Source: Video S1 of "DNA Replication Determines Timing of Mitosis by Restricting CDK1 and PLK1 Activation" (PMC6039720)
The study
The authors ask whether DNA replication itself influences cell cycle progression. They made human hTERT-RPE1 (retinal pigment epithelial) cells lacking p53, in which both copies of the replication-licensing factor CDC6 carry two degradation tags, mAID and SMASh, so that CDC6 can be destroyed quickly.

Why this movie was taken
It is an example from time-lapse experiments following single, unsynchronised cells after treatment. Doxycycline (DOX) induces OsTIR, needed for auxin-driven degradation; auxin (AUX) acts on the mAID tag, and asunaprevir (BMS) on the SMASh tag; a CDC7 inhibitor (XL-413) blocks origin firing. Together they are meant to stop cells starting DNA replication. The view is a single transmitted-light panel in grey, with no fluorescent marker. The methods give a 20x air objective, 37°C and one image every 10 min; one second of movie is 100 min. Some frames in the file are repeats. No clock or scale bar is visible in the frames supplied.

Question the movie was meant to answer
How do the shape and division state of cells change over time under this treatment, and when do any changes happen?

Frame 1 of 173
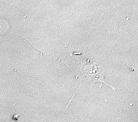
The cell at the centre appears to be in interphase: it is flat and stuck to the substrate, with a granular region of vesicles and organelles probably near the nucleus, and a thin process that could be a trailing tail or a folded edge. Spread RPE1 cells are thin and add little contrast, so their margins, nuclei and chromosomes are hard to see here, and I cannot tell whether this cell is in G1, S or G2. No cell is clearly rounded for mitosis; the small, isolated refractile bodies are more likely debris.

Normally, in G1, CDC6 works with ORC and CDT1 to load MCM helicases onto origins. CDC7 and CDK2 then fire those origins, and once the genome is copied, CDK1 and PLK1 activity rises to drive mitosis. Here, auxin and asunaprevir should remove CDC6 while XL-413 blocks CDC7, so a cell that has not begun S phase should be unable to replicate. Loss of p53 probably lets such cells pass a G1 arrest. The experiment then asks whether unreplicated cells wait, or enter mitosis, and when. Without a DNA marker, the readout is shape: mitotic cells lose adhesions, stiffen their cortex and round up, then divide or respread.

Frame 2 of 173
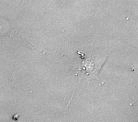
The central cell is still flat and in interphase, and it is remodelling its edges. The thin process that ran out from the granular region has gone, leaving two small bright bodies near where it ended, and a new thin line has appeared on the neighbouring flank. The granules have gathered into a more compact cluster and shifted away from the lost process. Isolated bodies elsewhere have stayed put, so this movement belongs to the cell rather than the stage.

The most likely cause is ordinary migration: actomyosin contraction and adhesion turnover pull in a tail while organelles are carried along with the cell body. A folded edge flattening out would look similar. The refractile bar beside the cell has become a lumpy cluster, perhaps a ruffle or debris moved by the cell surface.

The cell has not rounded up, so nothing here indicates mitotic entry. Migration continues in interphase, so these changes do not reveal whether replication is blocked.

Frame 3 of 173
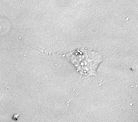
The central cell now seems to be pulling in and thickening while still held at a few adhesions. Its body stands out as a compact polygon with sharp margins and several bright, vesicle-like granules, and its edges bow inward between the corners, as expected when actomyosin tension pulls on a membrane pinned at separate adhesions. A thin, beaded strand runs from one corner, probably a retracting tail or retraction fibres. A small focus shift may exaggerate the contrast, but the line on the flank has also shortened and curved.

That line now looks like the cell's own margin, and the lumpy cluster I placed beside the cell lies within its outline, so it is in or on the cell.

This could be the first stage of mitotic rounding, when adhesions are dismantled and the cortex stiffens, or just contraction during migration or stress. The cell remains angular and attached, so mitotic entry is not established.

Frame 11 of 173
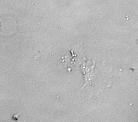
The cell has completed a mitosis: the contraction at frame 3, which I left open, was the start of mitotic rounding. Its corners pulled in until it formed a smooth, refractile ball tethered by a fine strand, as expected when adhesions are dismantled and cortical actomyosin stiffens under CDK1 control. Two roughly parallel bands then appeared across it, perpendicular to the later division axis; these are probably separating anaphase chromatids. A furrow produced two similar-sized daughters, which quickly flattened as CDK1 activity presumably fell and adhesions re-formed. The lumpy cluster stayed with one daughter.

At 10 min per new image, rounding to respreading took about an hour, with no obvious mitotic delay. An orderly, bipolar division suggests that this mother had replicated her DNA before the block took hold, because unreplicated chromosomes lack sister chromatids to bi-orient; without a DNA marker, this remains an inference. Her daughters are the informative cells, since they should enter G1 unable to license or fire origins.

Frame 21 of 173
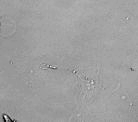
The two daughters are moving apart in early interphase, probably while finishing cytokinesis. Over about 100 min, the one carrying the lumpy cluster moves away, and her granules draw into a narrow line. The other stays broad and flat, with her granules gathering toward one side. Neither re-rounds.

From frame 14, a small dense body sits between them and lags behind as the gap widens. A fine strand ties it to the cluster-carrying daughter from about frame 17, and from about frame 19 a second, fainter strand runs on to the flat daughter, so for a while the body sits on a thread spanning both cells. That is the arrangement expected of a midbody on an intercellular bridge, which daughters stretch by crawling apart. In other human cells, ESCRT-III cuts the bridge beside the midbody. A retracting tail carrying a fragment could look similar, and no cut is visible yet.

The daughters are therefore probably in early G1, when origins would normally be licensed, but shape cannot show whether licensing has failed. A thick, tapered refractile object, possibly another cell, has entered at the edge of the field.

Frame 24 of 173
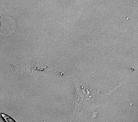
The daughters are probably completing abscission, the final cut of cytokinesis. The strand joining the small dense body to the flat daughter is lost within one step after frame 21, while that daughter's granules retreat. In the same step the body makes its largest shift so far toward the daughter carrying the lumpy cluster, as a strand under tension would pull it once the other side let go. The thread on her side survives, clearest at frame 23, and the body keeps trailing her as she crawls. This strengthens the midbody reading: a bridge cut on the flat daughter's side would leave the remnant tethered to her sister. A retracting tail that snapped and recoiled could look similar, and these threads are faint.

The gap widens over about 30 min as both cells crawl apart, and the cluster changes from a narrow line to a lumpy arc, probably as the cell surface beneath it moves. Both daughters stay flat, so they are still in interphase and probably early G1, with no visible sign of the replication block. The tapered refractile neighbour pushes farther in and changes angle, as a motile cell would.

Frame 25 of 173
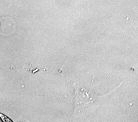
The daughters remain flat, migrating interphase cells, and the clearest change is on the one carrying the lumpy cluster, where the arc becomes a short, sharp refractile bar beside a few separate granules. It resembles the bar at frame 1, so this is probably one rigid particle or folded membrane that the moving cell surface turns to different angles. It could pass for a metaphase plate, but the cell has not rounded and has only just divided, so that is very unlikely.

The possible midbody remnant shifts only slightly and turns. A granule now lies between it and the bar, so any thread there is hard to follow in this image, and this step neither adds to nor undoes the sister tether seen up to frame 23.

The flat daughter's granules loosen into a wider group, and the curved line beside it stands out more, partly because the whole image is brighter. Organelle movement with ordinary migration explains this; nothing reveals the replication block.

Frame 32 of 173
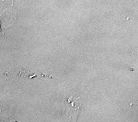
The daughter carrying the lumpy cluster is probably reeling in the midbody remnant. A fine thread first runs from one of her granules to the dense body, which then draws close and ends up in line beside the refractile bar. This supports the sister tether, which was hard to follow at frame 25, and fits a bridge cut on the flat daughter's side. In other human cells such remnants are kept on the surface or engulfed; a retracting tail would look similar. The bar swings through several angles without changing length much, as a rigid particle on a moving surface would.

The flat daughter appears to retract a tail. Her curved line straightens, as if under tension, then vanishes within about 20 min while her granules compact and travel away from it, though a brightness and probable focus change may help hide it. A new faint line later trails from the granules.

Over roughly an hour, neither daughter rounds up. Both remain motile and in interphase, with replication status still hidden. The tapered neighbour has almost left the field.

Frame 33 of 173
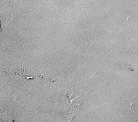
Both daughters are still migrating in interphase, with their granules shifting as the cell bodies move. In the daughter carrying the refractile bar, the bar swings again and moves away from her sister, keeping about the same length. The dense body at the end of her row shifts the other way, so the gap between them widens, and a few fine granules show beside it. That weakens the reeling-in I proposed at frame 32: the body may be an ordinary vesicle or remnant carried by local membrane or cytoplasmic flow.

The flat daughter's granules advance slightly and loosen into a beaded row and a fainter arc. The fine line trailing from them gives way to a broader, broken band, perhaps a tail being drawn in or a ruffling margin.

Neither cell is rounding, and one imaging step this soon after division says nothing about whether licensing has failed.

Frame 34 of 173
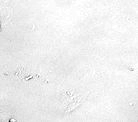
Both daughters are still flat, migrating interphase cells, and their contents continue to rearrange without either cell rounding up. In the daughter carrying the refractile bar, the bar tilts but hardly travels, while the neighbouring granule and the dense body both move back toward it. This reverses the separation at frame 33, so I gave that single step too much weight as evidence against reeling-in. Granule and body moving together suggests they ride on the same cytoplasm or membrane, perhaps drawn in as that margin contracts, but back-and-forth flow fits as well, and the body's identity as a midbody remnant stays open.

The flat daughter's granules spread into a looser group, bordered on one side by a smoother oblique line where the broken band lay. This is probably her margin under tension or a fold, though the much brighter image hides faint detail.

A small refractile body at the field's edge shows more fully, perhaps a neighbouring cell or debris. Replication status remains hidden.

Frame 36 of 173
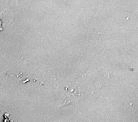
Both daughters keep crawling in interphase, and their contents now travel as groups rather than jostling separately. In the daughter carrying the refractile bar, the bar, the neighbouring granule and the dense body shift together while isolated debris stays put, so her cell body or its cortex is probably moving as a whole. The dense body closes only slightly on the bar. It therefore seems physically coupled to this cell, but no thread shows whether it is a midbody remnant.

The flat daughter appears to pull in one margin. The oblique line beside her granules shortens and moves inward, while the leading granules advance the same way and condense into two bright spots. Actomyosin contraction at a trailing edge would do this, although a flattening fold is possible. The daughters no longer separate noticeably.

The refractile body at the field's edge moves and becomes irregular, favouring a neighbouring cell over fixed debris. Within 20 minutes at most, neither daughter rounds up, and replication status remains hidden.

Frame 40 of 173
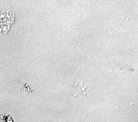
The daughter carrying the refractile bar is drawing her contents together into one compact cluster while both sisters keep crawling in interphase. Her dense body first meets the neighbouring granule, then the two close on the bar over about 30 min until neither can be told apart from it, and the scattered granules on the opposite side thin out as well. Material converging from both sides suggests inward transport, probably rearward actin flow carrying surface particles toward the cell centre, or dynein moving vesicles toward the centrosome. That fits retrieval of a midbody remnant, but an ordinary vesicle would follow the same path.

The flat daughter's marginal line disappears early, and her granules shift away from her sister and loosen, consistent with a retracted tail followed by forward movement, so the gap widens again.

A bulky, granular neighbour pushes into the field. Its lumpy outline could mean a thick, vesicle-rich migrating cell or a blebbing, stressed one. Neither daughter rounds up, and replication status remains hidden.

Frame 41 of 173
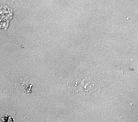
Both daughters are still flat, migrating interphase cells, and the inward-gathered material in the daughter carrying the refractile bar has partly come apart again. Her bar tips to a steeper angle and separates from the fainter granules on the side away from her sister. The bar and its neighbours were therefore probably pressed together at frame 40 rather than fused. Local cortical or cytoplasmic flow explains this without stable retrieval of a midbody remnant, which can no longer be picked out.

The flat daughter's granules regroup around a faint oval outline beside the brightest one. This could be the edge of her nucleus, with vesicles packed around it, but a membrane fold or slight focus change could also produce it.

The bulky granular neighbour draws back while debris elsewhere stays put, so it is moving, and its still-lumpy outline leaves stress unresolved. A small dense speck appears near it, perhaps floating debris. Neither daughter rounds up, and replication status remains hidden.

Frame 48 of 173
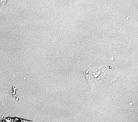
The daughters are migrating apart in interphase, and the flat one picks up a particle and sweeps it inward over her surface. A small dense body that had sat fixed to the substrate since the start of the movie stays put until about frame 43, as her granules advance toward it. It then comes loose and travels back toward her granules, fast at first and then slowing, over about 50 min. Debris elsewhere does not move. The particle was outside her when she arrived, so this is probably her thin leading lamella sliding under or over it, gripping it, and carrying it on rearward actin flow toward the thicker cell body; a vesicle inside her is unlikely. A curved line appears briefly beyond the particle as it is carried in and then fades, perhaps a ruffle or the front of that lamella.

Her sister crawls the opposite way. The bar beside her granules kinks into a bent chain, then straightens with granules trailing behind it. This weakens my rigid-particle reading and favours a flexible fold or several adjoining bodies.

The bulky granular neighbour has almost left the field, and the other refractile neighbour extends a tapered, straight-edged margin into it. Neither daughter rounds up, so no mitotic entry is visible, and replication status remains hidden.

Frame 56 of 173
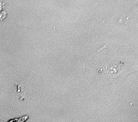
The flat daughter is migrating in a burst while her sister has nearly stalled, and both remain in interphase. Over about 80 min, the flat daughter's granules move slowly at first and then jump forward late in the interval, leading and trailing groups together. This suits mesenchymal crawling, where rear adhesions hold until actomyosin tension frees them, although no tail is seen letting go. The particle she picked up stops moving inward by about frame 49 and now rides forward just ahead of her granules. Its rearward sweep has therefore ended, as expected if it has left the fast-flowing lamella and is held on the slower surface of the cell body.

Her sister reverses, drifting slightly back toward her. A fine line extends from the bar and fades within about 40 min, probably a membrane fold or retraction fibre.

Fresh granules near debris that is still fixed may mark another thin cell arriving. About eight hours after division, untreated RPE1 cells would often still be in G1, which averages 7.9 h in this line (PMC6423720), so the absence of rounding does not yet distinguish blocked from normal cycling.

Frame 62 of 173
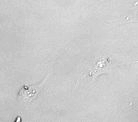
The flat daughter has reversed direction: her granules and the particle she carries now travel together toward her sister, and the side that led at frame 56 becomes her tail. That margin draws out into a tapered process, straightens into a thin strand, then largely disappears, all within about 50 min, while an edge of her body bows inward. Actomyosin tension on lingering adhesions, followed by release, would explain this, though a focus change may hide part of the strand.

Her sister is pulling her contents together. The bar tilts and ends as a compact dense body, the trailing granules close up beside it, and a curved outline appears around the group. A fine line toward the flat daughter appears late and persists, perhaps a new process or a taut margin.

This resembles the compaction before the mother's rounding at frame 3, so it could precede mitosis, but contraction during turning is at least as likely. Neither daughter has become a ball, so mitotic entry is not established and replication status remains hidden.

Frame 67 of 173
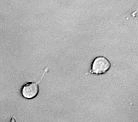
Both daughters now appear to be entering mitosis, almost in step. Within about 50 min, each draws its thin sheet into a thick polygon or teardrop, then into a smooth, refractile ball, as expected when rising CDK1 activity dismantles adhesions and stiffens the cortex. The daughter carrying the dense cluster leads by a step or so and stays tethered by a thin strand with a swollen tip, probably a retraction fibre at a lingering adhesion; her flat sister keeps one pointed corner. The contraction at frame 62, which I thought at least as likely to be turning, was the start of this rounding.

It begins about nine hours after the furrow that made them. In untreated RPE1 cells, G1 averages 7.9 h, mean S phase in the three lines compared is 7.6-10.1 h and mean G2 3.4-4.0 h (PMC6423720), so a full cycle takes about 20 h. Nine hours leaves little room for a normal S phase, so these cells may have skipped it: without active forks, ATR-CHK1 signalling probably fails to restrain CDK1 and PLK1. The sisters' synchrony suggests a shared inherited timing, but sister phase lengths are also well matched in untreated cells (PMC6423720). Neither cell shows a chromosome plate, so stress or death remains possible, though their smooth outlines argue against blebbing apoptosis.

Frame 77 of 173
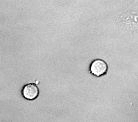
Both daughters finish rounding and then stay round, as if held in mitosis. Over about 100 min, the flat sister loses her pointed corner early and becomes almost spherical, with a few small knobs along one margin. The other draws in her tail, whose swollen tip moves in toward her cell body with a short pause midway. A tip that moves is not firmly anchored, so my lingering-adhesion reading at frame 67 fits less well than a released tail.

Neither cell shows a chromosome plate, separating bands or a furrow. Their mother went from rounding to respreading in about an hour, and M phase in untreated RPE1 cells averages about half an hour (PMC6423720), so the daughters, round for nearly two hours, are already well past a normal mitosis. If they are unreplicated, each chromosome has no sister chromatid and cannot bi-orient. In other human cells it is stable attachment rather than tension itself that silences the spindle checkpoint (PMC4686852), so error correction would probably keep detaching these chromosomes, leaving unattached kinetochores that restrain APC/C and keep CDK1 high. Smooth outlines without blebbing weaken the case for apoptosis, but shape alone cannot prove mitosis. A granular neighbour, still flat, spreads in at the field's edge, so rounding is not general here.

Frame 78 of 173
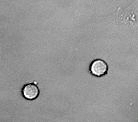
Both daughters remain held in the rounded state, with little change over at most one 10-min imaging step. The one with the swollen-tipped tail draws it slightly closer to her cell body, continuing the retraction, while the formerly flat sister keeps her small marginal knobs and loses a little more of the blunt bulge between them. Neither elongates, furrows or respreads, which fits cells that keep CDK1 active because their chromosomes cannot satisfy the spindle checkpoint, but one step adds little to that argument. Their interiors show only faint mottling, altered partly by the darker image, so no chromosome plate can be read from it.

The granular neighbour is still flat and pushes farther into the field, its granules spreading out ahead of the brighter cluster as in a crawling interphase cell. Migration nearby argues against a general collapse of adhesion in the culture, although one neighbour is a small sample.

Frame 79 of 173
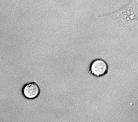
Both daughters are still held round, and the one with the tail has almost finished taking it back. Its swollen tip, which stood clear of her surface one step ago, now lies flat against her margin as a low cap. Cortical tension probably pulled the last membrane into the cell body, although the tip could simply have tilted out of view. A small dense fleck just inside the nearby margin stands out more. It may be a remnant of her dense cluster or a surface fold, and it is too small and too close to the edge to be read as a chromosome plate.

Her sister keeps her marginal knobs, and neither cell elongates, furrows or respreads, so the hold continues without new evidence about its cause. The flat neighbour's granules regroup slightly backward while a long curved line, probably its lamellar edge, becomes clearer, which fits continued interphase movement.

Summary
In a normal cycle, CDC6 helps load MCM helicases in G1, CDC7 helps fire the origins, and active replication signals through ATR-CHK1 to hold back CDK1 and PLK1 until S phase ends. Here the treatment is meant to remove CDC6 and block CDC7. Times assume 10 min per frame; no neighbouring frames proved identical, so they are probably close to true. A flat mother cell rounded, divided and respread in about an hour (frames 3-11), probably because she had replicated before the block took hold. Her daughters then crawled for hours as thin interphase cells (11-61), probably completing abscission around frame 22. They began contracting near frame 62, about nine hours after the furrow, and were balls by frames 65-66. Neither furrowed. The formerly flat daughter stayed round for about 12 h, then blebbed and broke into lobes within about 20 min (139-140) and shrank to a small dense remnant. Her sister stayed round for about 17 h, then lost her sharp, refractile margin (about 166-170) and ended as a faint granular patch. I interpret this as early CDK1-driven mitotic entry without replication, a spindle checkpoint hold, and death of at least one cell.

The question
The movie answers this largely. The shape changes are clear: one apparently normal division (3-11), flat migration (11-61), near-synchronous contraction and rounding (62-66), a long round phase without division, then one fragmentation (139-140) and one loss of margin (from about 166). Mean phase lengths add up to roughly 20 h for an untreated RPE1 cycle (PMC6423720), so rounding at nine hours is early, which supports the idea that replication normally delays mitosis. However, no DNA marker shows that the daughters failed to replicate, no chromosome plate confirms mitosis, and no untreated control accompanies the movie. Neighbours in the field stay flat, so rounding is not a general collapse of the culture. Whether the second daughter is rupturing or starting to respread after slipping out of mitosis is undecided when the movie ends.

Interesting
First, the sisters rounded almost together despite different movements (62-66), as if they shared an inherited timer, such as similar cyclin or CDK levels at birth. Sister phase lengths are also highly correlated in untreated cells (PMC6423720), so synchrony alone does not point to the treatment. Confidence is moderate for this pair, low in general. Compare sister and unrelated-cell intervals across many pairs, with a CDK1 or cyclin B reporter.

Second, the daughters entered together but left the round state about five hours apart and in different ways (139-140 versus about 166-170). In drug-arrested cancer cells, death and slippage are independent, variable pathways that compete during arrest (PMC3006339), which could separate sisters. I am confident of the prolonged rounding and of the fragmentation, less so that the checkpoint caused the hold. Image histone and kinetochore MAD2, then inhibit MPS1: checkpoint-held cells should exit promptly. A caspase reporter and cyclin B would tell death from slippage.

Third, a dense body between the daughters sat on a thread reaching both (19-21), lost the thread on one side by frame 22, and then joined the other daughter's contents (32-40), suggesting one-sided midbody inheritance. Confidence is low to moderate, since the threads were faint and a tail fragment could look the same. Follow tagged MKLP1 and tubulin after division, with a membrane marker to distinguish surface retention from engulfment.

